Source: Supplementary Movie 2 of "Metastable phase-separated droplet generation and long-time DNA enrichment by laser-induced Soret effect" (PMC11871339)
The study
The authors use local laser heating to try to induce phase separation in a cell-free, water-based mixture of two polymers, dextran (DEX) and polyethylene glycol (PEG), and test whether DNA can be concentrated this way. A 1064 nm infrared laser is focused on an ITO-coated glass plate, which absorbs the light and heats the liquid locally (by about 10 K at most).

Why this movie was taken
To test spatial control of the method. The sample is the PEG-rich upper phase taken from a mixture of 6 wt.% DEX and 2.6 wt.% PEG with lambda-DNA (29 ng/µL), in an 85 µm thick chamber held at 298 K. The laser was applied for 5 min at each of a series of chosen positions about 50 µm apart; the stated interval between irradiations is 1 min. The field is 676 µm square; playback is 100X. The first frame is a grey transmitted-light view (probably phase contrast) with overlaid blue and green grid lines; the last is green on dark, probably DNA stained with SYBR Gold. No clock is visible in the two frames seen.

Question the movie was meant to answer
What appears in the mixture, and where, when the laser is applied at successive positions, and does irradiation at one position affect its neighbours?

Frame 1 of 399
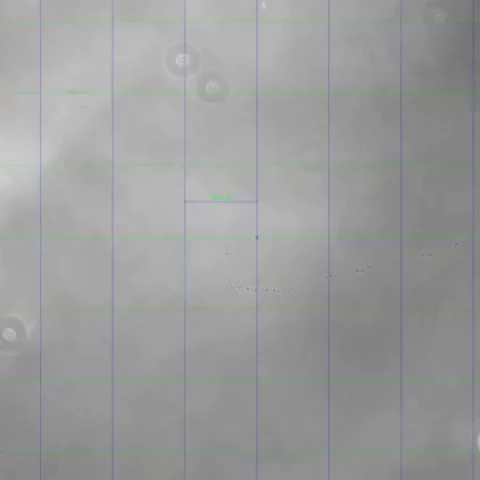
This is a cell-free mixture, a minimal analogue of the crowded cytoplasm. PEG and dextran repel each other enough to demix, and the liquid here is the PEG-rich phase of an already separated mixture. It should therefore sit close to its coexistence limit, with minority dextran and long lambda-DNA coils dissolved in it. In other PEG/dextran systems near the critical point, DNA gathers in dextran-rich droplets and PEG excludes it (PMC4390863).

The laser adds a local temperature gradient. In other laser-heated solutions PEG drifts away from heat, and the resulting PEG gradient pushes suspended particles toward the warm spot (PMC12177947); dextran and DNA could respond in the same way. Enough local enrichment could cross the demixing threshold and produce a dextran-rich droplet that captures DNA. Warmth itself probably works against this, because PEG/dextran mixtures made uniform when warm separate on cooling (PMC4390863). Convection could also contribute. Heat should dissipate within seconds, whereas polymer gradients spread 50 µm over roughly a minute or more, so one site could deplete or feed the next.

For now the solution appears to be a single phase at this resolution: no row of droplets interrupts the mostly smooth background. The few haloed round bodies and the dotted trail of specks were already there, and are probably debris, stray droplets or surface flaws. Transmitted light cannot show where the DNA is.

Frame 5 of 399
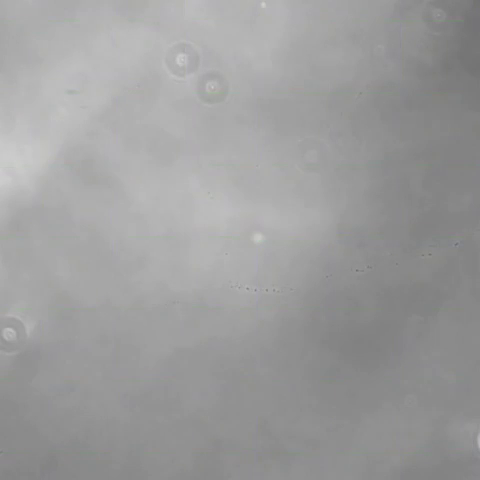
Laser heating has probably begun at the first chosen position, where the PEG-rich liquid now carries a compact bright spot about 15 µm across. It arises exactly at the marked target, first as a small glow and then larger and brighter, while no similar spot appears elsewhere. Either of two things could produce it. Dextran may already be gathering in the warm zone as PEG drifts outward, nucleating a dextran-rich droplet with a higher refractive index. Or the spot may be only leaked laser light or a thermal lens, since warming changes the refractive index within a fraction of a second. Its soft edge and lack of a clear dark ring favour caution. A real droplet should keep growing and outlast the laser.

The haloed bodies and dotted specks stay in place, so they show no strong flow, though surface-bound ones would not report it. DNA remains invisible in this view.

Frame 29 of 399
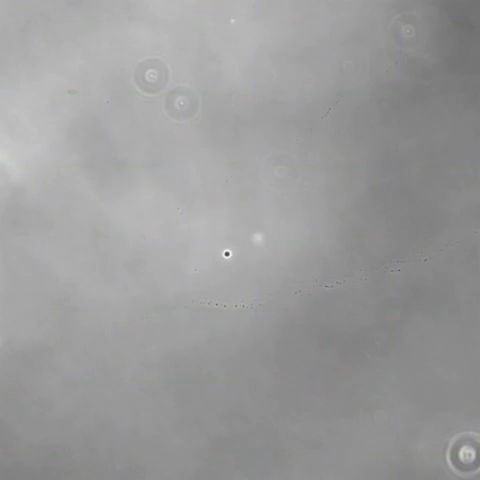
The PEG-rich liquid has very probably demixed under the laser, leaving one compact droplet that survives outside the heated spot. A dark core appeared inside the first glow within a few frames, darkened quickly, then went on widening more slowly to the end of the exposure. Growth that slows without stopping could mean that nearby dextran was running short, or that the polymer gradients were nearing a balance. The soft grey core then turned sharp and black while the glass was still, probably as the laser switched off. Its dark body and bright rim fit a denser, dextran-rich phase.

The stage then carried the sample about 50 µm, moving droplet, specks and haloed bodies together. The droplet is about 6 to 7 µm across and has not visibly dissolved, so it is no thermal lens. Slow polymer diffusion or a stable coexisting phase could preserve it; a burn in the ITO is less likely but not excluded.

A coreless glow now marks the second site, where the beam stays fixed. Its return before any core suggests the first glow was mainly an optical effect of the laser or heat. DNA is still unseen.

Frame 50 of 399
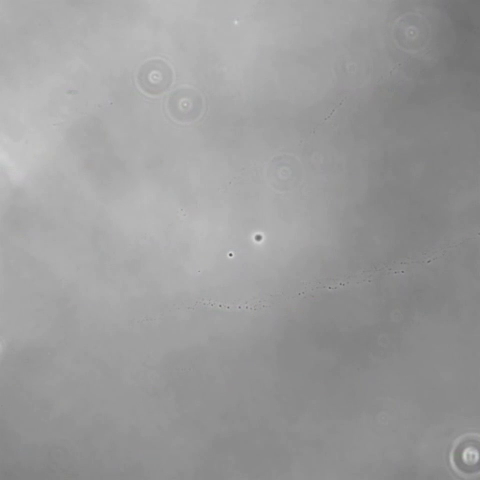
The hot spot is now gathering a second droplet while the first, no longer heated, dissolves. At the new site a faint dark core forms within the glow, then darkens and widens to about 9 µm, fast at first and more gradually later. This repeats the first site's sequence, so local demixing works again only about 50 µm away. The core stays with the beam as the glass slips a few micrometres, which argues strongly against an ITO burn.

The first droplet shrinks steadily from about 6 to 4 µm, about three-quarters of its volume if spherical, so the stable coexisting phase I allowed for earlier now looks unlikely; slight refocusing could explain part of the change. Without heat, the PEG gradient probably relaxes and dextran diffuses back into the liquid. The new hot spot may also draw away dextran and hasten this, but shrinkage alone cannot separate the two. The droplet moves only with the glass, so its material is not transferred by fusion. DNA remains unseen.

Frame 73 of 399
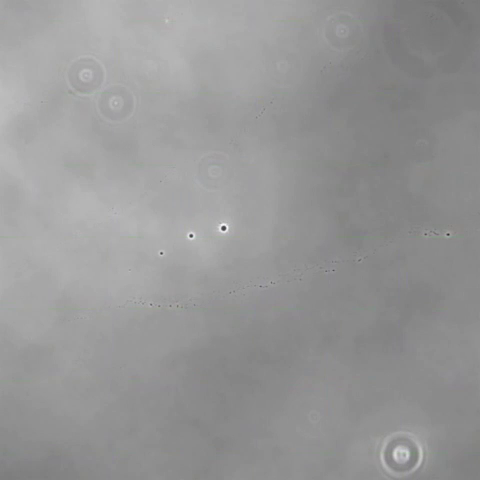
The PEG-rich liquid has now demixed at a third site, so two earlier rounds of local dextran enrichment have not exhausted the supply. The sequence repeats: a coreless glow at the new target, a faint core, rapid darkening, then slower widening. The soft core turns sharp and black, about 7 µm across, just before the stage carries it away, probably because the laser has switched off and the heat-induced refractive index gradient no longer blurs it. No glow marks a fourth site yet.

The three droplets stay about 50 µm apart without drifting together or fusing, and the oldest is smallest, the newest largest. The second repeats the first droplet's decline, shrinking from about 7 to 5 µm since it lost its heat, roughly two-thirds of its volume if spherical. The first now shrinks much more slowly, from nearly 4 to about 3.5 µm. Simple dissolution should speed up as a droplet gets smaller, so the first may have shed excess dextran early, or be pinned to the glass; at this size the resolution limit also hides small losses. No depletion by its neighbours is evident. DNA remains unseen.

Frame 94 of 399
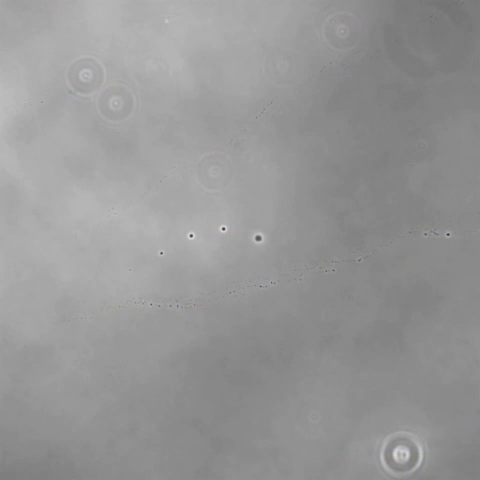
The PEG-rich liquid demixes at a fourth site, about 50 µm beyond the third, while the third droplet gives back material now that its heat is gone. The new droplet follows the earlier sequence: a faint core in the glow darkens quickly, then fills out more slowly to about 8 µm. Three earlier rounds have therefore not visibly weakened the response.

The third droplet shrinks progressively from about 7 to 4.5 µm, roughly three-quarters of its volume if spherical, whereas the first and second change little. Its loss of the size lead shows that size does not simply follow age, and supports early shedding of excess dextran followed by a slow phase. As the PEG gradient relaxes, dextran probably returns to the surrounding liquid. The third droplet is also nearest the active hot spot, so competition for dextran could contribute; recent heating and proximity cannot be separated here. No droplet drifts or fuses, and DNA remains unseen.

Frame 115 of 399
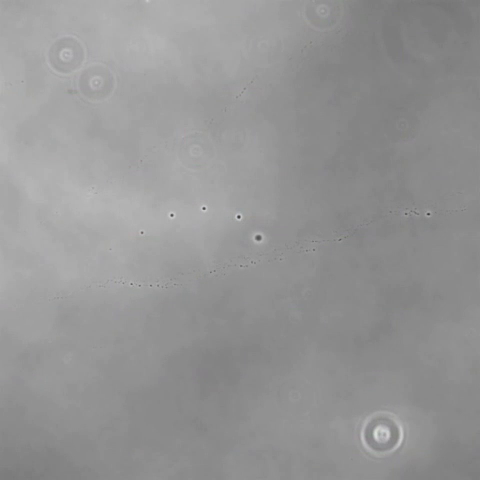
The PEG-rich liquid demixes at a fifth site, and the fourth droplet, now without heat, gives back material. The fifth site shows first a coreless glow, then a faint core that darkens rapidly and fills out more gradually to about 8 µm, a size similar to its predecessors. The hot spot can therefore probably still draw on enough dissolved dextran, even though the path has turned and this site lies only about 40 µm from the fourth droplet.

The fourth droplet shrinks from about 7 to 4.5 µm, probably as the PEG gradient relaxes. The third, which shrank fast last round, now loses only a few tenths of a micrometre, the second does the same, and the first grows fainter. Nearby specks do not fade, so this is probably slow continued dissolution and not a change of focus. The closer hot spot causes no obviously greater loss from the fourth, which weakly argues against strong competition for dextran, although the shrinking droplet is again the nearest one. Nearby specks are neither drawn in nor grow, so demixing stays confined to the heated zone. DNA remains unseen.

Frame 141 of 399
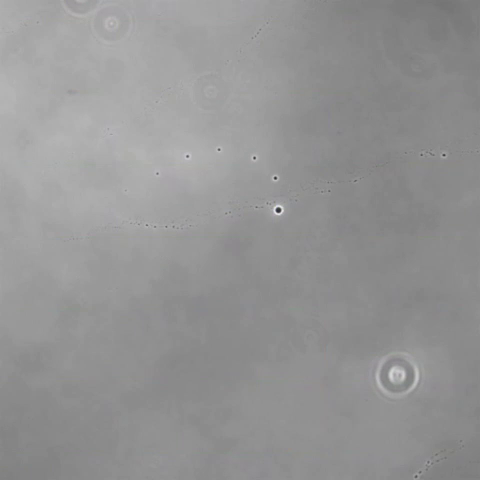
The PEG-rich liquid demixes at a sixth site, about 45 µm from the fifth droplet, so local heating still finds enough dissolved dextran to gather. The first clear view of the target already shows a faint core inside the glow, which darkens and fills out more slowly. Once the heat is off, this droplet is sharp, black and just under 8 µm across, no smaller than its predecessors. No glow marks a seventh site yet.

The fifth droplet, now unheated, shrinks progressively from about 6.5 to 4 µm, as the third and fourth did, probably by returning dextran as the PEG gradient relaxes. The first looks slightly smaller and fainter, which is probably very slow dissolution, since the specks keep their contrast.

The sixth site lies beside the dotted trail, yet specks less than 20 µm away keep their places and are not swallowed. They are probably fixed to a surface, so they cannot rule out flow in the liquid. DNA remains unseen.

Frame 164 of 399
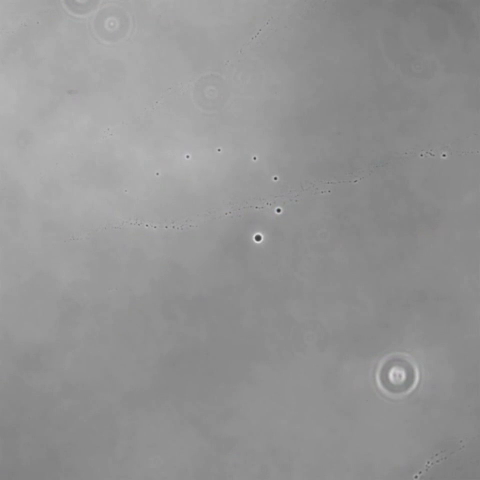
The PEG-rich liquid demixes at a seventh site, about 48 µm from the sixth droplet. A faint core inside the glow darkens quickly, then widens more slowly to about 9 µm. This site lies in clear liquid away from the dotted trail, so demixing probably needs no visible speck as a seed. The droplet then turns sharp and black without moving, and its apparent edge tightens slightly, while nearby specks keep their focus. Probably the laser has just switched off. The thermal lens vanishes, and cooling may also sharpen the contrast between the phases, since PEG/dextran mixtures separate more readily when cooler.

The sixth droplet, no longer heated, shrinks progressively from just under 8 to about 5 µm, while the older ones change much less. This again fits partial return of dextran as the PEG gradient relaxes, although the new hot spot nearby could contribute.

A faint dot lies one spacing before the first droplet. It was already there before any heating in this movie and has not faded as the first droplet has, so it is probably a speck and not a product of the laser. DNA remains unseen.

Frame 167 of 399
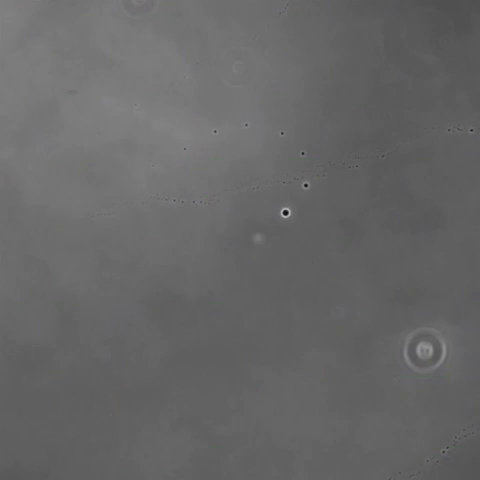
The seventh droplet has survived the pause between exposures, and heating has probably just begun at an eighth site about 50 µm away. A coreless glow marks the new target. Since earlier droplets formed only after such a glow, it probably shows laser light or warming, before enough dextran has gathered to demix.

If one round of roughly 23 frames equals the stated 6 minutes, this interval is about 45 s. Heat should leave the liquid within seconds, yet the seventh droplet stays sharp and close to 8 µm. Its loss of material is therefore probably paced by slower polymer diffusion, not by cooling itself.

All seven droplets, the faint dot before them and the specks shift by the same amount as the stage moves, so the droplets neither slip relative to one another nor fuse. The older ones look slightly fainter, but the illumination dimmed before the stage moved, so this is not evidence of dissolution. DNA remains unseen.

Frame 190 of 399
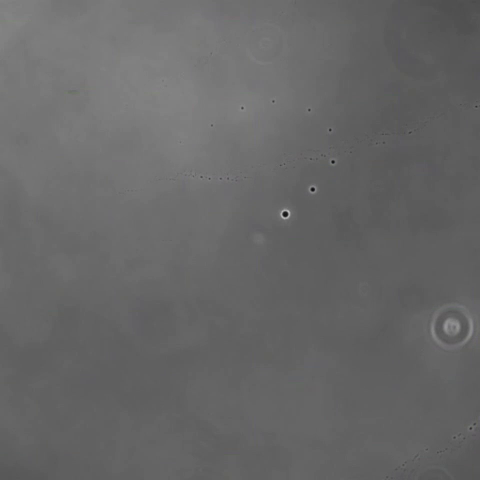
The PEG-rich liquid demixes at an eighth site, and the hot spot has just moved on about 50 µm to a ninth, where there is only a faint coreless glow. A small core appears early in the eighth glow, then darkens and widens; once out of the beam the droplet is sharp and about 8 µm across. Seven earlier rounds have not visibly weakened the response, so each exposure probably gathers only a small part of the dissolved dextran.

The seventh droplet, now unheated, shrinks gradually from about 8 to between 5 and 6 µm while its neighbour grows. Sizes along the chain now fall broadly with age, from the eighth to the first, which is 3 µm or less. Older droplets therefore seem to keep dissolving, but slowly, although such small sizes approach the resolution limit. The fainter dot beyond the first keeps its contrast, as a fixed speck would, so the first droplet's fading is probably not just a change of focus. None fuse, and DNA remains unseen.

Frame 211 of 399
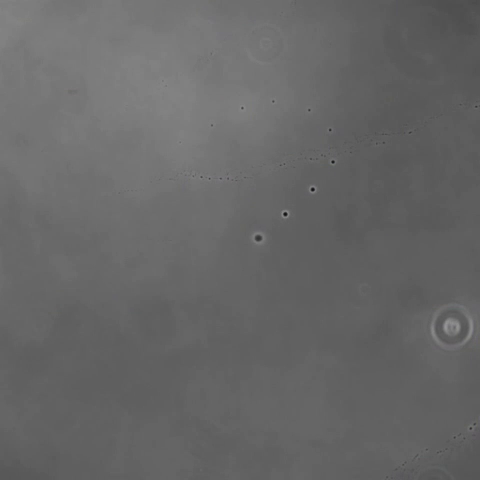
The PEG-rich liquid demixes at a ninth site, about 50 µm beyond the eighth droplet, so the heated spot still draws in enough dextran after all the earlier rounds. A faint core appears early within the glow, darkens quickly, then fills out more slowly to about 9 µm while heat still softens its edge.

The eighth droplet, now without heat, shrinks from about 8 to between 5 and 6 µm. If it is roughly spherical, it has lost more than half its volume, probably as the PEG gradient relaxes and dextran returns to the surrounding liquid. Part of that dextran could feed the ninth droplet, because their volume changes are similar in scale, but no bridge or drift between them is visible.

The seventh droplet keeps shrinking by about half a micrometre and older ones change less, consistent with much slower dissolution after the first loss. None fuse, and DNA remains unseen.

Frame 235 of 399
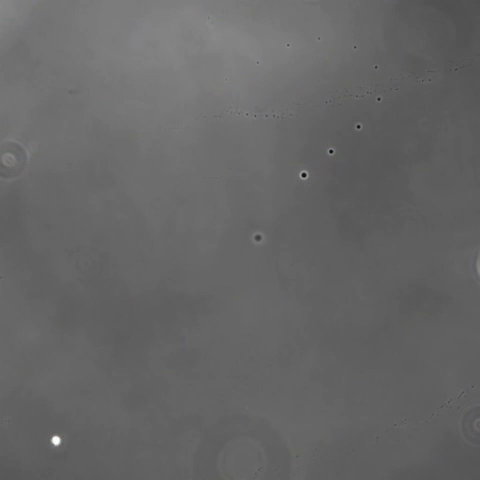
The PEG-rich liquid demixes at a tenth site, this time about 110 µm from the ninth droplet, so local heating needs no close neighbour to gather dextran. A coreless glow gives way to a faint core that darkens and widens to about 8 µm. It looks slightly paler than the ninth did at a similar stage, possibly meaning less dextran has accumulated, although focus or weaker heating could also explain it.

The wider gap is a useful test of neighbour effects. The ninth droplet, now unheated, shrinks only from about 7.5 to 7 µm, and keeps far more of its material than the eighth did, which fell from about 8 to below 6 µm in a similar time. This suggests that at 50 µm a hot spot hastens the loss of the last droplet, by drawing dextran away or by warming its surroundings, so my earlier view that competition was weak now looks less secure. One comparison cannot settle it.

The seventh and eighth droplets still shrink slowly, none fuse, and DNA remains unseen. The bright round body came into view with the stage move and is not a laser product.

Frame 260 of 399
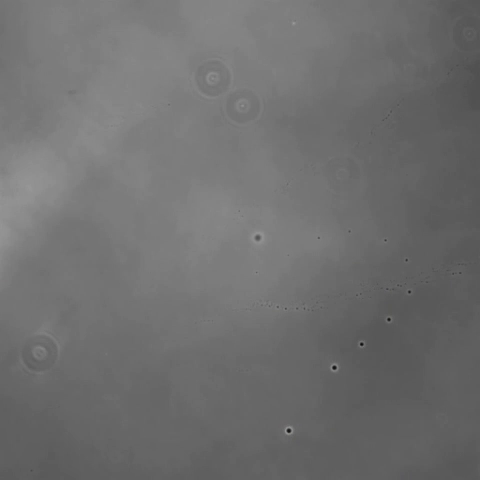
The PEG-rich liquid demixes at an eleventh site, after a jump of about 275 µm from the tenth droplet back toward the start of the chain. The new site lies only about 48 µm from the first droplet, so liquid beside an earlier exposure can still supply dextran, either because it has been replenished or because it was never strongly depleted. A coreless glow persists at first, then a faint core appears and gradually darkens and widens to 7 or 8 µm.

The tenth droplet turns sharp and black when its heat ends, so part of its earlier pallor was optical. Yet it is only about 7 µm across, smaller than the eighth and ninth when they were fresh, which fits my suggestion that it gathered less dextran. With the next hot spot far away it then shrinks very little, to about 6 µm, again as if distance spares a droplet.

The first droplet fades further beside the new hot spot, while the neighbouring speck does not, so this is probably dextran loss, whether slow dissolution or hastened by the nearby heat. All droplets keep their spacing through the long stage move, without fusing. DNA remains unseen.

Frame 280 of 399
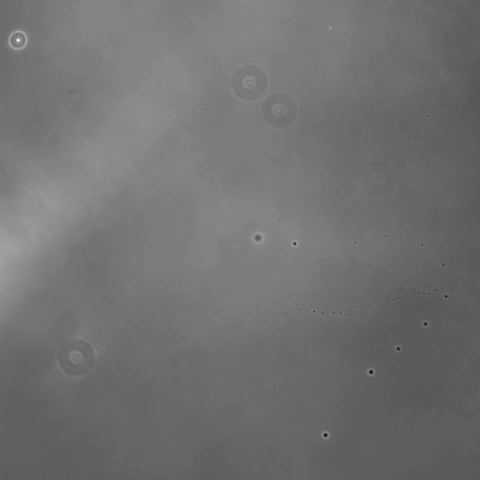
The PEG-rich liquid demixes at a twelfth site, about 52 µm from the eleventh droplet, as the eleventh loses material. The glow is coreless at first; a faint core then darkens and widens to about 8 µm, so nearby dextran still suffices. Its soft edge suggests heating continues.

The eleventh droplet, sharp once its heat is off, shrinks progressively from about 7 to 4 µm, the steepest loss so far, probably returning dextran as its PEG gradient relaxes. The ninth and tenth, whose next exposures were about 110 and 275 µm away, stayed at 6 to 7 µm after similar times without heat. The steep loss thus returns when the next hot spot is close, which strengthens the case that a nearby hot spot hastens its neighbour's loss, by drawing away dextran or by warming. Just three droplets make this comparison, and the eleventh's surroundings, exposed earlier, might also be poorer in dextran.

The tenth keeps shrinking slowly, to between 5 and 6 µm. The first droplet, now very faint, survives the second exposure on this side of it. None fuse, and DNA remains unseen.

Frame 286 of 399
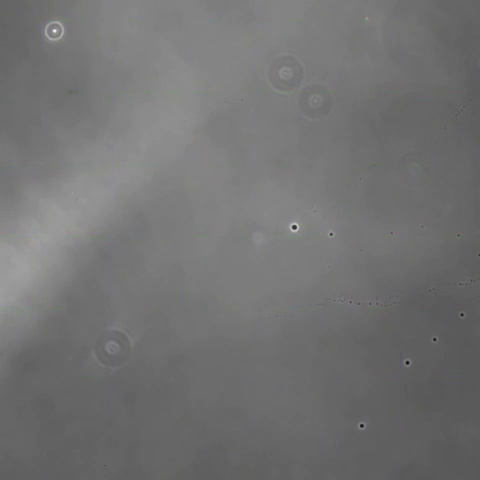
The twelfth droplet survives once its heat is gone, and the hot spot has moved to a thirteenth site about 53 µm further on, where no new phase has formed yet. The droplet's blurred edge becomes sharp and black at about 7 µm, as earlier droplets' did. It shows no clear shrinkage so far, consistent with loss paced by polymer diffusion rather than cooling.

At the new target the liquid shows only a faint, coreless glow that persists over a few frames, probably some tens of seconds. Since warming should be nearly immediate, the delay before a core probably reflects the time PEG needs to drift outward and dextran to gather.

This site extends the row into liquid not exposed earlier in the movie, yet lies close to the twelfth droplet, so its coming loss can test whether a nearby hot spot hastens shrinkage. The eleventh is slightly smaller, the faint older droplets barely change, and none fuse. DNA remains unseen.

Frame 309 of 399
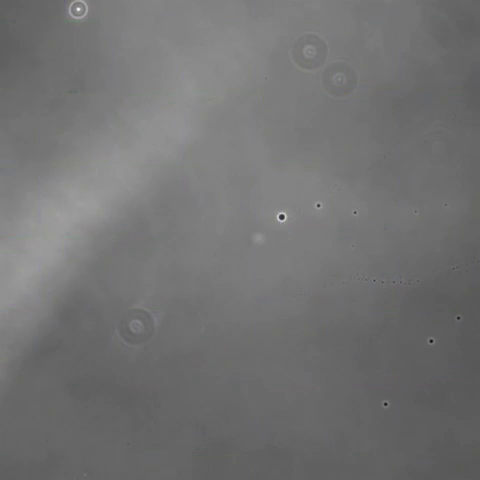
The PEG-rich liquid has demixed at the thirteenth site while the twelfth droplet, now unheated, lost material. A faint core arose within the glow, darkened quickly and then widened; once the heat is off the droplet is sharp and about 8 µm across, so dextran supply is not visibly flagging.

The twelfth droplet shrank progressively from about 7 to between 4 and 5 µm while its neighbour grew. Although it borders liquid not exposed earlier in the movie, it lost roughly two-thirds of its volume or more if spherical, so previously depleted surroundings need not explain steep loss. The ninth and tenth, spared a close follow-up exposure, have been unheated for far longer, yet are still at least as large as the twelfth and clearly larger than the eleventh. This favours a nearby hot spot hastening the loss, though spontaneous dissolution surely contributes.

The first droplet is now barely detectable, probably from slow dissolution, since the specks have not faded. A coreless glow marks a fourteenth site, about 45 µm from the thirteenth droplet, where the path turns. None fuse, and DNA remains unseen.

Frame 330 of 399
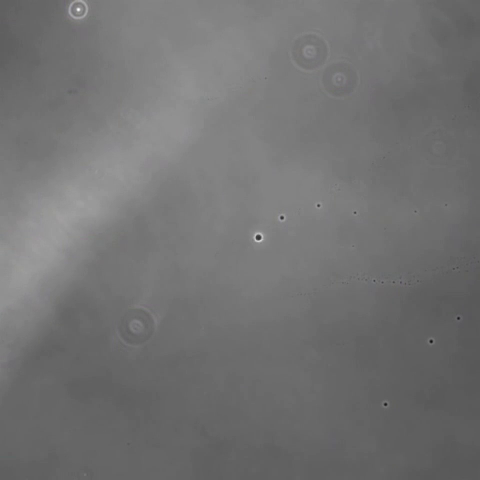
The PEG-rich liquid demixes at the fourteenth site, about 44 µm from the thirteenth droplet, and heating has probably just ended there. A faint core appears early in the glow, then darkens and widens gradually. In the last step, with the stage still, its grey, soft image turns sharp and black at about 7.5 µm. Nearby specks keep their focus, so this again fits the end of heating, through loss of the thermal lens and perhaps stronger demixing on cooling, and not a sudden gain of dextran.

The thirteenth droplet, now unheated, shrinks steadily from about 8 to 5 µm, roughly three-quarters of its volume if spherical. It is already slightly smaller while the new core is still faint, so its loss need not wait for a growing neighbour. Spontaneous return of dextran as the PEG gradient relaxes fits this well, though the active hot spot could already contribute. The twelfth and older droplets change much less, including the faint first. None fuse, and DNA remains unseen.

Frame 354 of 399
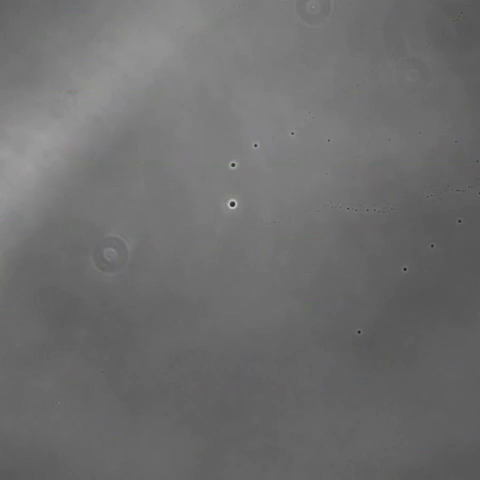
The PEG-rich liquid demixes at a fifteenth site, about 55 µm from the fourteenth droplet, and the outcome barely differs from earlier rounds. A coreless glow is followed by a faint core that darkens quickly and widens more slowly; once the heat is off, the droplet is sharp and black, between 7 and 8 µm across. Because fresh droplets keep falling between about 6 and 8.5 µm, whether beside older exposures or in liquid not exposed earlier in the movie, size is probably set more by heating strength and duration than by local supply. No glow is visible at a sixteenth site yet.

The fourteenth droplet, now unheated, shrinks progressively from about 7.5 to 5 µm, losing roughly two-thirds of its volume if spherical. This fits dextran returning as the PEG gradient relaxes, but with the next hot spot so close, competition again cannot be separated out. The thirteenth shrinks further, from about 5 to below 4 µm, older droplets change less, and the first remains barely detectable. None fuse or leave their relative positions, so the row still records where the laser was aimed. DNA remains unseen.

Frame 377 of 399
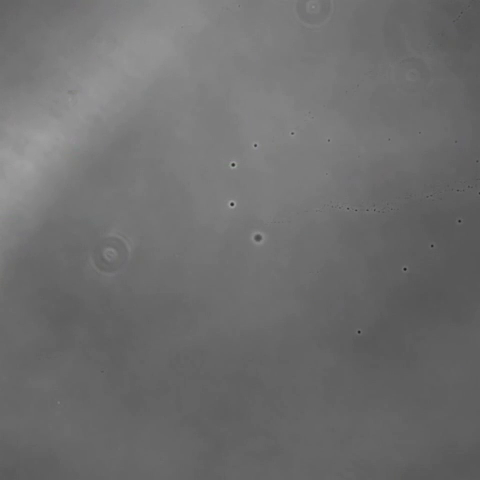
The PEG-rich liquid demixes at a sixteenth site, about 60 µm from the fifteenth droplet, where the path turns back toward the isolated tenth. A faint core soon follows the glow; it darkens quickly, then widens more slowly to about 9 µm. Its soft grey body suggests the laser is still on, with the thermal lens blurring it.

The fifteenth droplet, now unheated, shrinks from about 7 to 5 µm, losing roughly 70% of its volume if spherical. It changes little in the first few frames, then its diameter falls at a nearly steady pace throughout the exposure while the new core fills out. This timing fits both spontaneous return of dextran as the PEG gradient relaxes and a pull or warming from the new hot spot, so it does not separate them. The better test remains distance: the ninth and tenth, whose next exposures were about 110 and 275 µm away, lost only about a quarter of their volume in one round.

The fourteenth and older droplets shrink much more slowly, and none fuse or drift. DNA remains unseen.

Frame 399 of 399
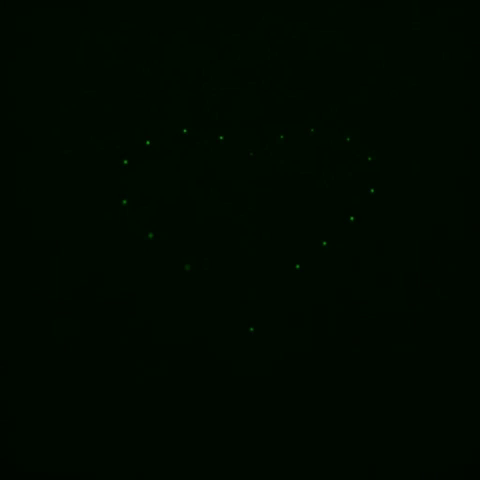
DNA is now seen to be concentrated in the laser-made droplets: the fluorescence view, probably SYBR Gold, shows 17 spots tracing a heart, one per numbered exposure. Before this switch of view, a seventeenth core formed about 65 to 70 µm from the sixteenth, coreless at first, while the sixteenth shrank from about 8 to 7 µm once unheated.

The haloed bodies and dotted trail show no matching signal, so the staining marks the demixed droplets rather than any particle. Dextran-rich liquid probably takes up the long coils that PEG excludes. Even the first droplet, almost invisible in transmitted light, still holds faint signal, so DNA outlasts much of the dextran loss.

The newest spot is broad and dim, while several shrunken ones are compact and bright. Its total signal is also lower, little more than half that of the thirteenth to fifteenth, so compaction alone does not explain the difference: DNA probably goes on entering after the dextran has gathered, though defocus could also dim the newest spot. Total signal is lower again in the second to fifth droplets and least in the first, so DNA probably leaks away as old droplets dissolve.

The faint speck beyond the first droplet has no DNA signal. Neighbouring exposures may affect size, but they erased no droplet.

